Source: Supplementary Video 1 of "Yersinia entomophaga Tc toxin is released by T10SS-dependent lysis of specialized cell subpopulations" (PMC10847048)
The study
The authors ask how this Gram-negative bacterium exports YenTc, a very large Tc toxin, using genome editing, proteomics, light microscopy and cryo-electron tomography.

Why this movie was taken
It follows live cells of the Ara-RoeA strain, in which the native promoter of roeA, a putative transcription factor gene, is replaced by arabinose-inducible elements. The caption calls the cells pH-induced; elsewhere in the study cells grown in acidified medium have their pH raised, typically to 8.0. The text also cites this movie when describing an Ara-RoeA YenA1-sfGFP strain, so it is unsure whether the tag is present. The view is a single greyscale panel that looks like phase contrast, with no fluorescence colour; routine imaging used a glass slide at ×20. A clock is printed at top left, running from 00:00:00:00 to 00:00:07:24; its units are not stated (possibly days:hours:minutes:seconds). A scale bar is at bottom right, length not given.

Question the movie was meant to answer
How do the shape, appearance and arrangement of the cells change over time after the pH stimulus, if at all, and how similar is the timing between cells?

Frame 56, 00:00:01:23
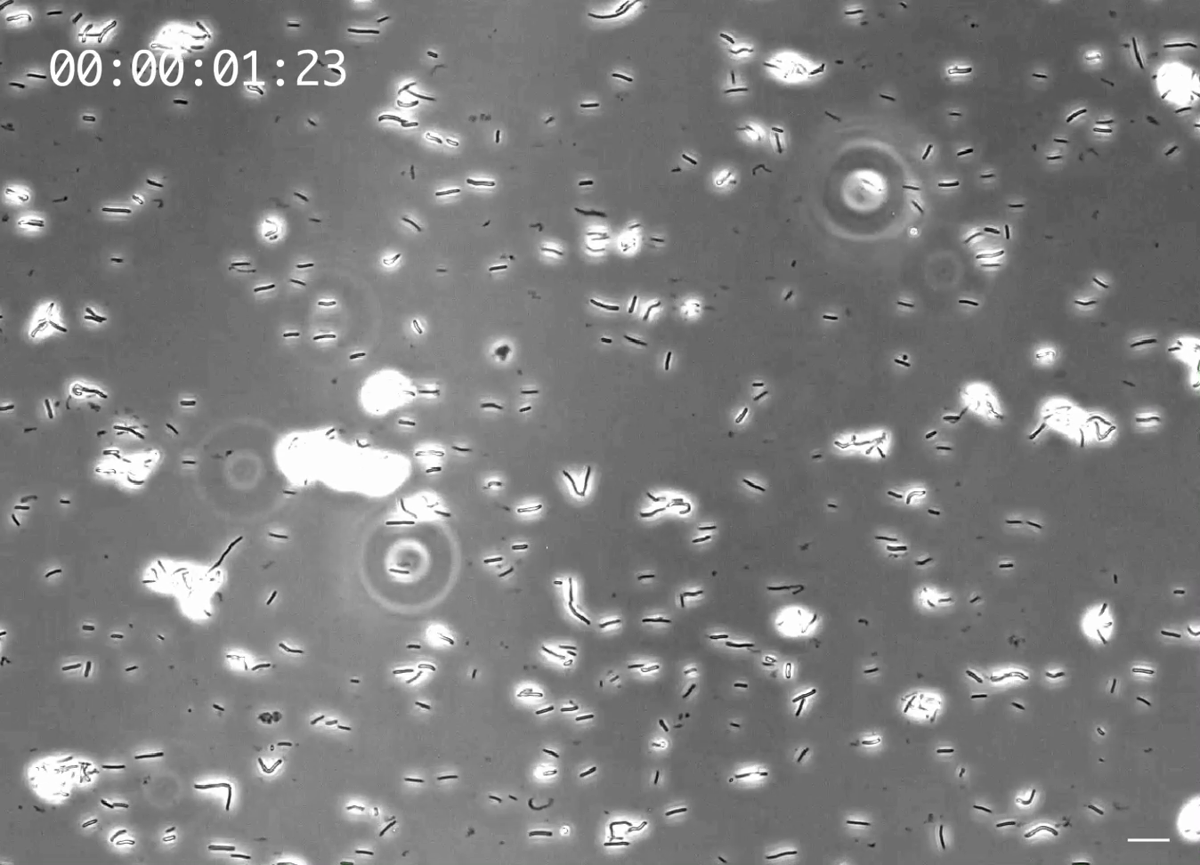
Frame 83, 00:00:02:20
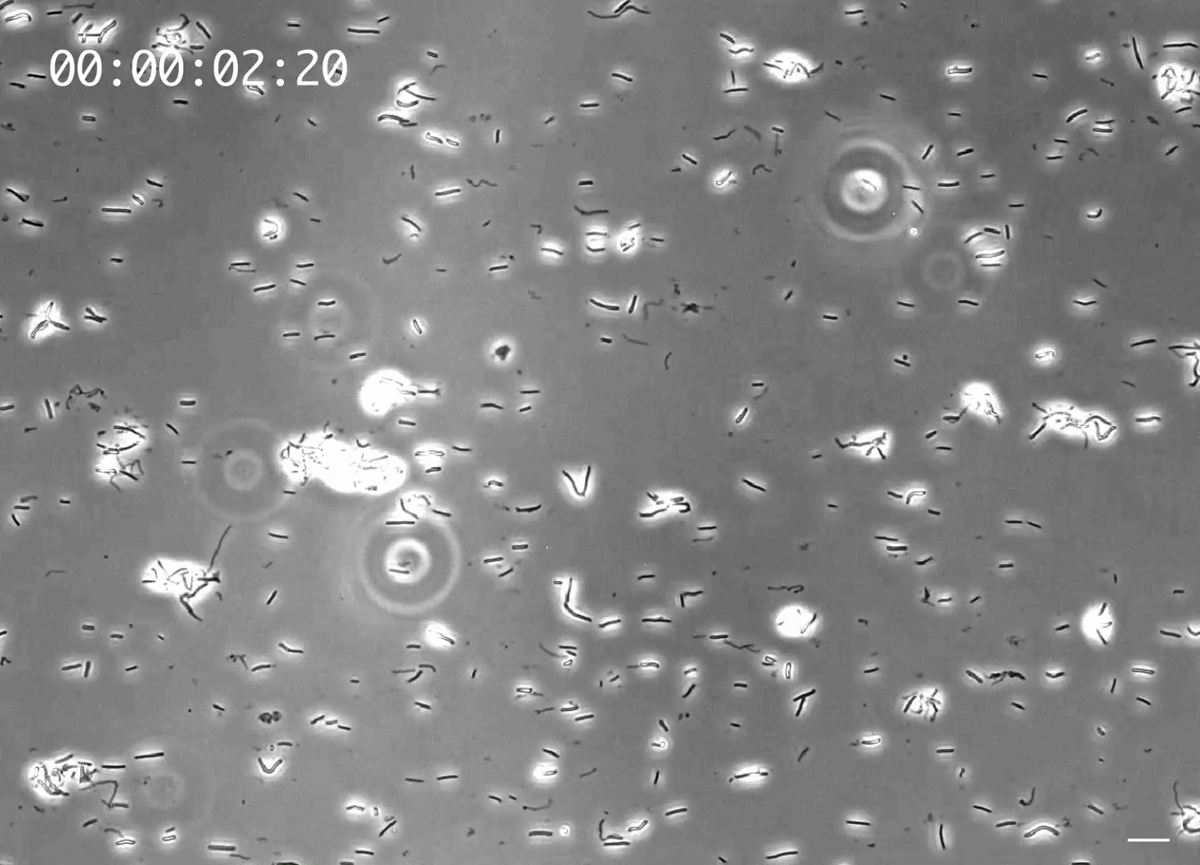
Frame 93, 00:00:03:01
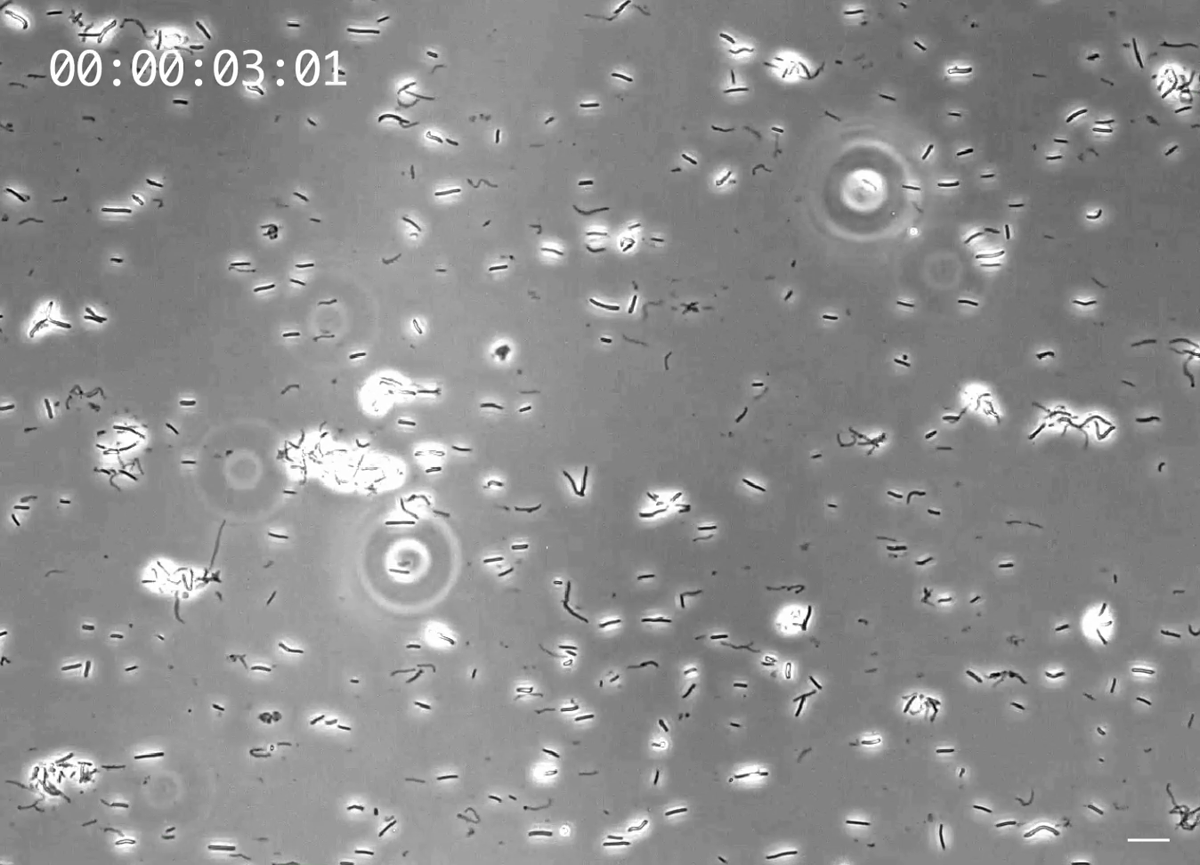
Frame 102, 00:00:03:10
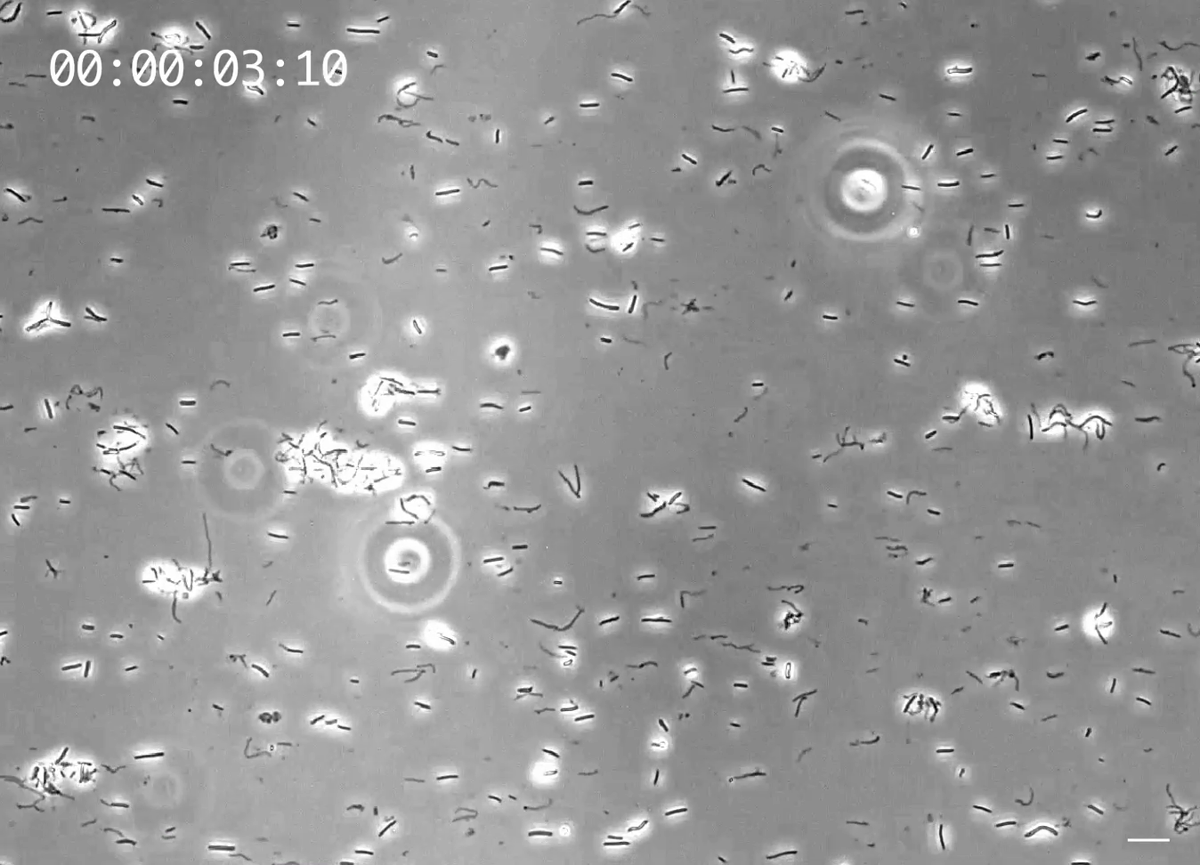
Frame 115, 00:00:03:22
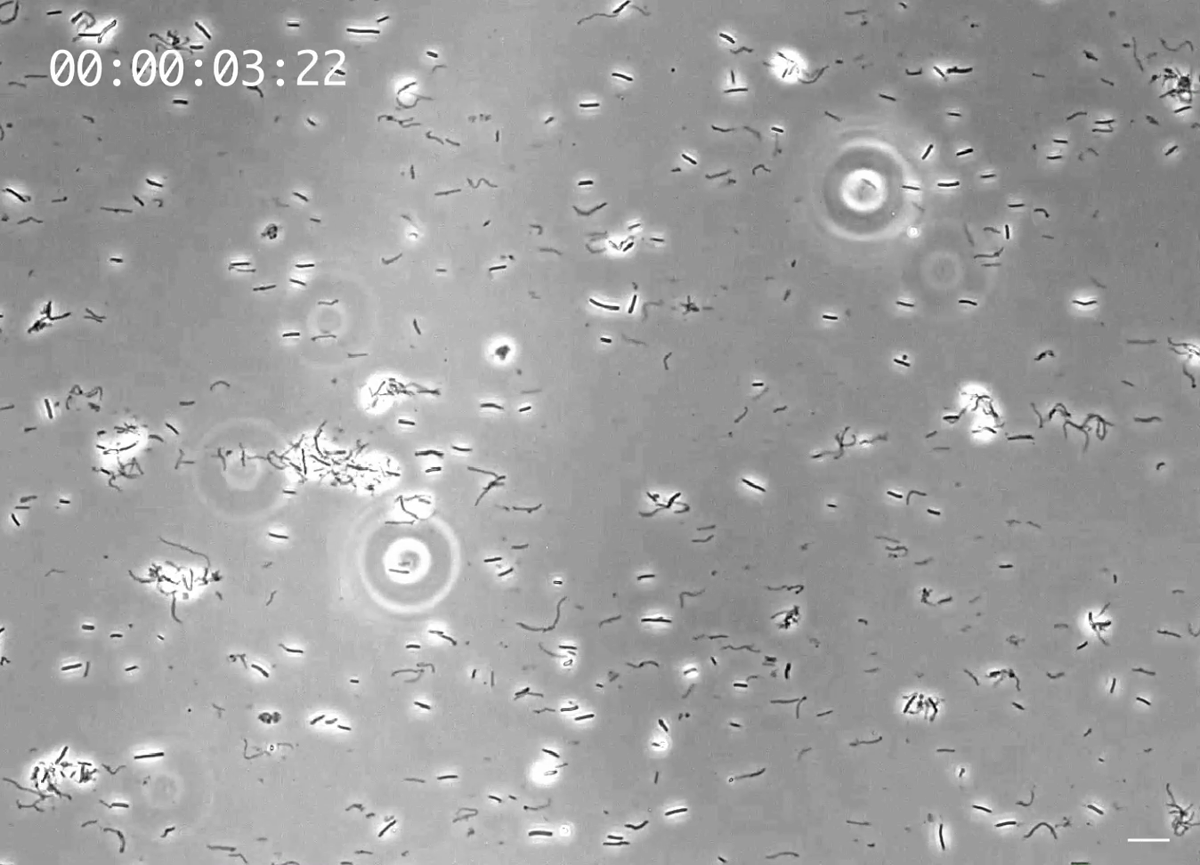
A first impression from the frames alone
Within adjacent pairs, the shorter rod seems to outlast the longer or thicker one. In at least three close pairs the longer or thicker member empties first. Below the curved rod, the longer member greys at about frame 61, while its short collinear neighbour stays dark and haloed until about frames 176-183. The longer rod right of the round clump greys at about frame 129, while its short neighbour is still full at the end. The pale-centred elongated cell empties at about frames 88-102 below a short rod that also stays full. The visible isolated holdouts here are mostly short and compact. The summary found no length effect across all tracked objects, but a pairwise comparison holds local medium, flow and focus roughly constant, and halo thickness may matter more than length. If real, cell size or cell-cycle state (perhaps unequal accumulation of lysis or toxin proteins between sisters) could set the lysis time. I picked these pairs by eye, so selection bias is possible.

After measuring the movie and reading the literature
Neighbouring cells do not burst by length order
In one movie of 190 toxin-releasing bacteria, the longer of two neighbours burst first no more often than chance (25 of 53 pairs); cells with a brighter optical halo tended to burst earlier, and the 11 that never lost their signal were mostly short, but why is untested.

Two tests that a biological reading needs cannot be run here: there is no reporter for RoeA or the lysis proteins, and no second movie of this strain. One that could be run came out weak: among isolated neighbours the brighter-halo cell went first in only 14 of 23 pairs (30 of 48 at longer range). The claims below are therefore narrow.

Yersinia entomophaga soldier cells burst after a pH rise. The first reader saw, in three groups, that a short rod outlasted a longer or thicker one. Those groups are real: in the clearest, the long rod empties at frame 57 and its short collinear neighbour at 183.

The rule fails in rods segmented without regard to fate. The longer neighbour went first in 25 of 53 close pairs, and the shorter outlasted in 15 of 27 mutual nearest neighbours. Length does not correlate with lysis frame among 190 rods (rho -0.09). This meets the reader's own refutation criterion. A weak residual effect in isolated rods (r -0.22) is the only support.

Why did it look true? Eleven of 190 rods keep their signal, and they are mostly short; nine are clean single cells. Two of the reader's three groups contain one. Remove non-lysing rods and the length effect vanishes (rho -0.003). Most of the shortest rods still lyse (25 of 31). The paper finds 26 of 440 induced cells without toxin reporter, a matching fraction, so unconverted cells are a reasonable but untested identity.

The reader also suggested that halo may matter more. Across 190 rods brighter halos go with earlier lysis (rho -0.49), and in 102 isolated rods less strongly (-0.33). The link survives correction for surrounding brightness, length and position and is present by frames 16-22. Against it: the isolated pair tests, a non-monotonic isolated quartile pattern, no agreement from core darkness, two named groups where the lasting short rod has the brighter halo, and no effect in the S. marcescens movie, which differs in species, trigger and magnification. Halo can mean thickness, density, or height above the glass; none was measured.

The source reports enlarged soldiers versus unaltered non-soldiers and calls this lysis synchronous; I found no timing against size, though the main figures could not be viewed. A sister study describes expressing cells widening before lysis. The clock is video timecode and the last frames are almost frozen. A reporter plus width measured before the pH shift would decide.

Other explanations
R1: size or cell-cycle clock acting through length. Against: 25/53, rho -0.003 among lysing rods. For: isolated local residual r -0.22. 0.1.
R2: halo is optical (height above glass, tilt, neighbours' halos added). For: effect falls from -0.49 to -0.33 in isolated rods; surrounding brightness itself correlates with lysis frame (-0.20, all rods); isolated pairs fail. Against: persists after regressing surroundings out (-0.43, -0.31). Height cannot be tested in one focal plane. 0.35.
R3: halo already reflects an early stage of lysis. Against: frames 16-22 predict. Cannot be excluded, since filming starts after the pH shift. 0.2.
R4: segmentation or threshold error. Against: clear steps in 40 random traces; first and last crossing differ by >15 frames in 1%. Hollow and clumped cells are mostly missing. 0.05.
R5: unequal inheritance between sisters. No lineage in the movie; untested.

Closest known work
Nearest: PMC10847046 (opened, passages): Y. entomophaga Chi2-sfGFP cells elongate, widen, then lose phase contrast. Same: enlargement goes with lysis. Differs: no ranking of lysis times after a shared pH trigger in the passages read.
PMC10847048 (source, opened): enlarged soldiers lyse, others do not; all-or-none.
PMC10101115 (opened): HolA reporter in a subset 'of various sizes'; roeA mutant cells shorter. No size-timing test seen.
PMC3166277 (opened): lambda lysis-time spread depends on holin allele, promoter activity and growth rate; no size test found.
PMC4353708 (opened by keyword, no match).
What is left as new: a within-population association of halo brightness with lysis order in one movie, and the absence of a length effect.

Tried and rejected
Mask area (null) and mask width (rho +0.19, opposite sign; 2-3 px is unresolved). Field-position gradient: none. Hollow cells: 4 detected, one debris, uninformative. Long rods rarely lasting to frame 176: 4/53 versus 19/137, p 0.32. Neighbours slightly closer in time than random, 27 versus 37 frames, not pursued. Searches on size or expression versus lysis time found nothing closer. Not possible here: reporter level, true width, height above glass, lineage, a second Ara-RoeA movie.

